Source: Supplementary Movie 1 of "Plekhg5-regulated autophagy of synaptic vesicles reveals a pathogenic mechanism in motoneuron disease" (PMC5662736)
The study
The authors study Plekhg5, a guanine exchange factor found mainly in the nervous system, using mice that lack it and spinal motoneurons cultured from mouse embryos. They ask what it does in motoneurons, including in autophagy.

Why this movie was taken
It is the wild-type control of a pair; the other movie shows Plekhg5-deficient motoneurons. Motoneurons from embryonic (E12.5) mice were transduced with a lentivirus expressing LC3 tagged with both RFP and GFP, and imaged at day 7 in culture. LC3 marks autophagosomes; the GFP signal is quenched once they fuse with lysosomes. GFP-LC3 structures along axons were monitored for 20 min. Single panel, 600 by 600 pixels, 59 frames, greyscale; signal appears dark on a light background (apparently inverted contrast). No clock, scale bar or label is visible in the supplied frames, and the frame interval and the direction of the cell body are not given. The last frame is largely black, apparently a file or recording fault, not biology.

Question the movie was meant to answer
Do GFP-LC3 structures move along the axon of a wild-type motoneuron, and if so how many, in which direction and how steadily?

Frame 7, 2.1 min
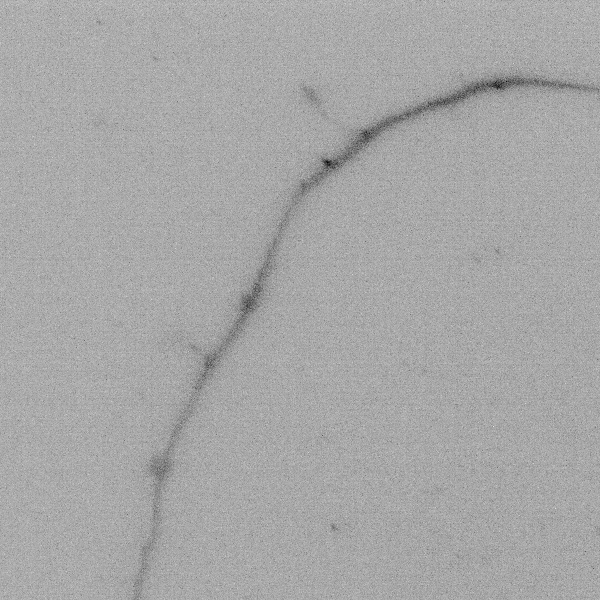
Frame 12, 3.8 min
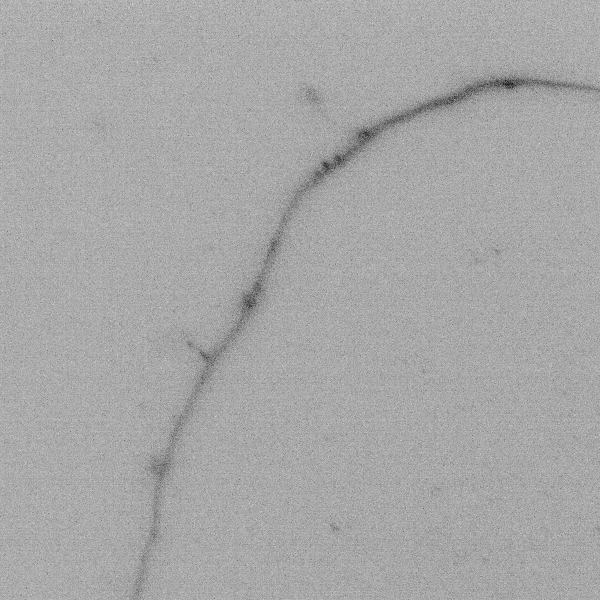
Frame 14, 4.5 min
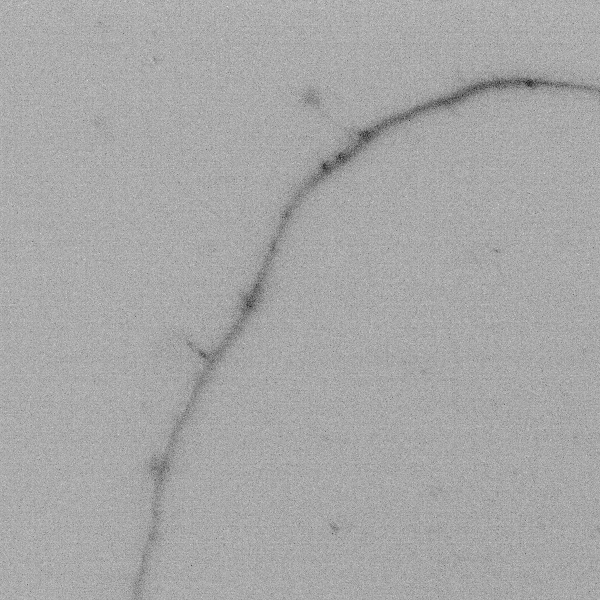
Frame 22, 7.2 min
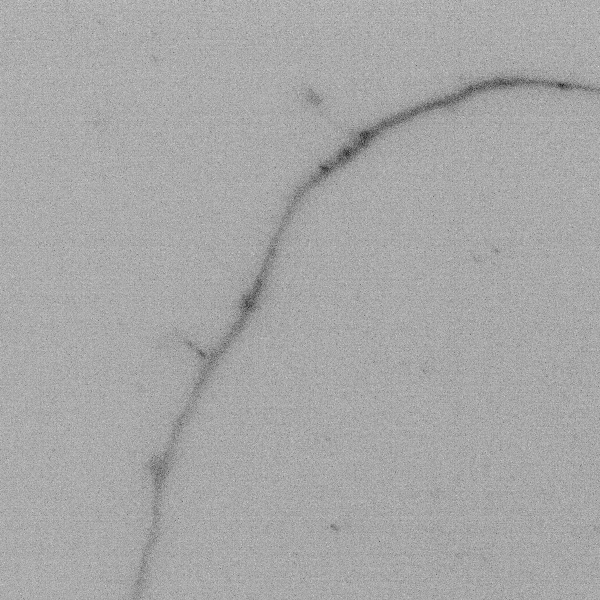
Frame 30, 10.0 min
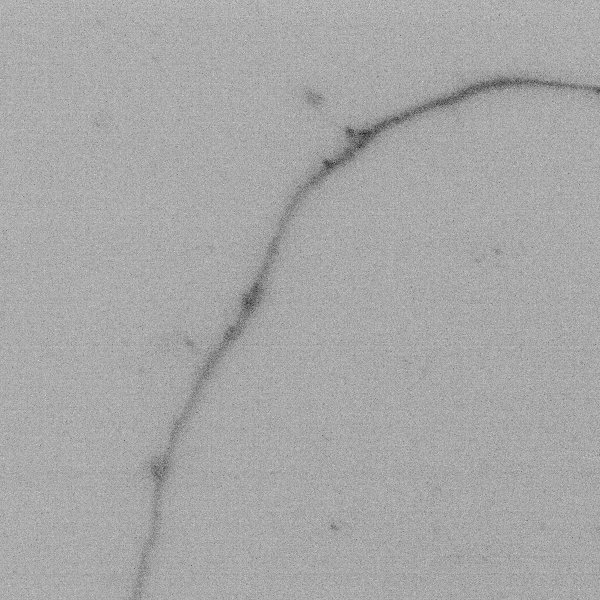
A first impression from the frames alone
An LC3-bearing organelle leaves the shaft, parks on a side projection for about five minutes, then returns and resumes travel in the common direction. The focus in the shaft at the projection's base slides onto the projection from about 2.8 min and stays until about 8 min. It is back in the shaft by 8.3-9.0 min and moves on to the midway accumulation, while its place on the projection pales. The lateral shift is only about one shaft width, but it is sustained and reversed. The usual picture is formation distally followed by travel along one microtubule bundle, and a reversible sideways excursion is not part of it. The projection might be a local autophagy site where the organelle picks up material or contacts ER or a lysosome, or the organelle may be captured by actin in a nascent branch. A crossing neurite or a shaft bulge is a duller possibility.

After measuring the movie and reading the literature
Autophagy organelle detours into axon side projection, returns
In one cultured mouse motor neuron axon, one LC3-labelled spot (probably an autophagosome) stepped sideways out of the axon into the base of a short side projection, stayed there for about 5-6 minutes, then slipped back and carried on along the axon in the direction most other spots move.

Autophagosomes in axons usually form far from the cell body and travel back along the shaft. The first reader saw one LC3 spot leave the shaft of a wild-type motoneuron, wait on a side projection and return. The pixels bear this out for one spot in one axon. What cannot be tested here comes first: there is one channel and no marker for membrane, actin or lysosomes, so identity and cause stay inferred.

Drift is under a third of a pixel. The spot starts in the shaft, creeping upwards. It moves out in steps, to about 7-9 px from the midline at frames 9-13 and about 12 px at frames 14-24. In frame 25 it is part-way back, in frame 26 in the shaft, and it then runs on; a second method agrees. Other travelling spots stay within about 5 px. The stay lasts about 5.5-6 minutes.

Is it one organelle? The signal is similar before, during and after, though not constant: low at frame 1, raised at frames 8-10 and 25-26. The parked spot fades as the shaft spot appears, and no other arrives. One organelle is the simplest reading. Does the projection move instead? A fainter outer spot moved outwards as entry began, so stretching may have helped. During the return, that spot and the far shaft edge stayed put.

Two incomplete relatives occur in the same axon. At the upper projection a spot leaves the shaft clearly, but only about half its signal goes at frame 33, the rest lingering to frame 42. At the first projection the outer spot drifts inwards, and a spot beside the base then runs up the shaft at frames 56-58. Movie 2 gives only an ambiguous spot. No spot passed the first base without stopping, so no frequency can be stated.

The stop itself is unexplained. An actin-rich base is a plausible trap by analogy with dendritic lysosomes and young axon branches. Pick-up or local autophagy is neither supported nor excluded.

The source paper's kymographs and counts (Fig. 5d-f) would show such a detour only as a pause, and Fig. 8h-i is still images. The nearest work found is autophagosome formation at fly filopodial tips; rat amphisomes dwell at boutons. What is left as new is a travelling LC3 organelle entering and leaving the base of an axonal side projection: one complete case.

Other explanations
1. Two different organelles. For: one channel, 20.7 s gaps, 14-px jump f25-26, signal not constant. Against: f25 intermediate, similar signal, no other focus arriving. About 8%.

2. The projection or a bulge extends and retracts, carrying the organelle. For: the outer spot moved out (about -10 px at f4-6 to -16 px at f9) as entry began. Against: second outward step (f13-14) and whole return (f24-26) with outer spot still near -16 to -17 px and shaft edge fixed. About 8% as the whole explanation; 30-40% as a contribution to entry.

3. Crossing neurite with its own cargo. Against: the focus comes from and returns to the shaft; nothing seen on the other side. About 3%.

4. Diffuse GFP-LC3 in a thickened base. Against: compact spot (sigma about 2.5-3.2 px), abrupt loss, matching shaft spot. About 3%.

5. Drift, noise, repeated frames. Excluded.

6. Local autophagy, cargo pick-up, lysosome contact. Signal after return is a little higher than when parked at r=9 px (3520-3874 against 2943-3498; f26 4365), but similar at r=7 px at f27-29; the shaft background rises towards the midway accumulation, so this is not evidence of pick-up, nor does it exclude it. Not mutually exclusive with the movement claim. About 10%.

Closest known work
Nearest opened: PMC7067798, fly R7 axon terminals: autophagosomes form at bulbous tips of synaptogenic filopodia, followed by filopodial collapse. Same: Atg8/LC3 structure in an axonal filopodium. Left as new: a travelling organelle entering the base from a mammalian axon shaft, waiting, and returning to transport.

PMC6884526 (opened): LC3/TrkB/SIPA1L2 amphisomes in rat hippocampal axons travel retrogradely, stop and dwell at presynaptic boutons. Same: stop, dwell. Differs: boutons; no sideways exit in the passages read.

PMC6669925 (opened): dendritic lysosomes stall at actin patches often at spine bases; myosin Va tether. Differs: dendrite, lysosome, in the shaft.

PMC8916118 (opened): cryo-ET of axon branch sites, organelle concentration, actin at base of premature branches. Differs: fixed snapshots; the passages returned do not treat LC3 organelles.

Not opened, openings only: PMC9768381, PMC11455771, PMC11134632 (axonal LC3 organelles, mainly retrograde).

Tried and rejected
First projection kymograph used a wrong line, redone on the fitted axis. Gaussian fits at f3, f7, f8, f30 hit the width limit, so their integrated values were replaced by fixed-disc sums. Fits at f32-34 are not the focus. My first account of the upper site as a repeat with return was narrowed: a check shows half the signal stays until f42. My first signal summary left out f1 (1635) and the f8-10 rise; both are now given. Movie 2's off-shaft spot rejected as a repeat (ambiguous). A passing-without-stopping denominator was sought at site A and none found.

